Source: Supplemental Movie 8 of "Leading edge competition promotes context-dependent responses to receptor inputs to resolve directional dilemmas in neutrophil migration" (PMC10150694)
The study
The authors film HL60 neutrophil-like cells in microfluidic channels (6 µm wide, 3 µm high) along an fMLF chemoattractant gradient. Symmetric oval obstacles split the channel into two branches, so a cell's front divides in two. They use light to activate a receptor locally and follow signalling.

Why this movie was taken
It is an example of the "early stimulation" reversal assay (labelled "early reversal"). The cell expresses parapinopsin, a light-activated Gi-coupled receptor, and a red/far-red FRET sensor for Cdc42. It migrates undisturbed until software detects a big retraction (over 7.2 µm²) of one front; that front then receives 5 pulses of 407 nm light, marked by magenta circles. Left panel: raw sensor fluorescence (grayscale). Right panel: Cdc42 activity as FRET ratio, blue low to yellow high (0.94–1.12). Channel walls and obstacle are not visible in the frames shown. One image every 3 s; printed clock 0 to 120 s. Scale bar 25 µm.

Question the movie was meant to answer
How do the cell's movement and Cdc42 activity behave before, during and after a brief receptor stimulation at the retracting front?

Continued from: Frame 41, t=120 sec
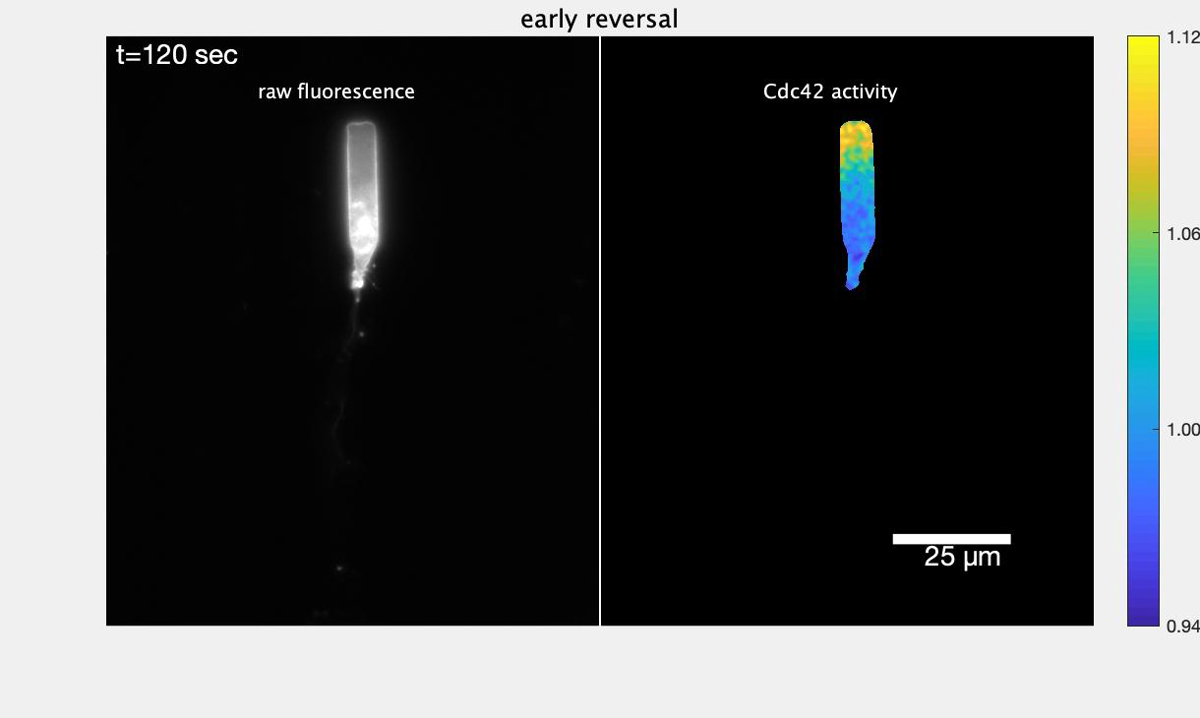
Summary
A confined neutrophil-like cell moves as one polarized motor. Cdc42 activity marks the protruding front, and the low-Cdc42 rear probably contracts through RhoA and myosin II, which were not imaged. At 0 s, activity caps a single front. By 15 s that front spreads into both branch entrances, and by 30 s it has split into two arms with similar tip activity, the right one slightly ahead, while the blocked notch between them loses signal. From about 36–45 s the right arm keeps advancing as the left loses Cdc42 activity and slows. The left tip's activity drops clearly from 51 s; the arm thins, then its tip retracts, fastest at 63–66 s. Five light pulses at its tip (54–66 s) do not stop this. The arm shrinks to a stub by 75 s and is absorbed by about 84 s; its last fibre is gone by 102 s. The original rear slows sharply after 39 s, nearly stalls from about 54 to 72 s, then resumes, faster after 84 s. From 90 to 120 s the cell migrates steadily with one Cdc42-rich front, at about 0.5 µm/s.

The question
Before stimulation, the losing front loses Cdc42 activity, slows and begins to retract (39–51 s). During the pulses (54–66 s) it keeps retracting as its activity falls through the cell's average toward cell-body level, while the winner advances with high activity. Afterwards (69–120 s) it disappears without sustained Cdc42 recovery or new protrusion, and the cell continues in the right branch.

The movie answers clearly for this cell's behaviour: early stimulation produced no reversal. It answers only partly what the receptor input does. One cell, without an unstimulated control or a receptor readout, cannot separate refractoriness from weak activation or too brief a stimulus, or show whether light slowed or sped retraction. The authors' late-stimulation movie, with the spot similarly straddling the edge, shows local Cdc42 rising within about 6–9 s and the arm regrowing, so spot placement is an unlikely explanation. A retracting arm that responds poorly would fit the refractory, myosin-dependent rear of strongly polarized HL60 cells (PMC8595366).

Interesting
1. Cdc42 activity fades at the notch by 30 s but persists at the advancing tips. Active Cdc42 may need a moving edge, or inward-curved membrane may disfavour it. The pattern is clear, the cause uncertain. Vary obstacle curvature, and acutely block actin assembly while imaging Cdc42.

2. The losing tip's Cdc42 activity falls in steps, dipping at 39 s while the tip still advances and collapsing from 51 s while the tip still holds its place, so signal loss may precede each mechanical change and the light may have come after commitment. Confidence is low: one cell, 3 s sampling. Image many splits faster, and stimulate at set times before and after the first activity drop.

3. The winner advances about 7 µm from 60 to 75 s while the original rear moves only about 1 µm and the losing arm collapses. Projected area gained on the winning side, about 43 µm², nearly equals that lost on the other, with the total near 205 µm², so the arm supplies the winner. Confidence is good for transfer. That the arm contracts as a second rear is inferred, though myosin gathers in a losing arm in the authors' myosin movie of another cell. Track cytoplasmic particles, image RhoA and myosin II, and inhibit myosin locally.

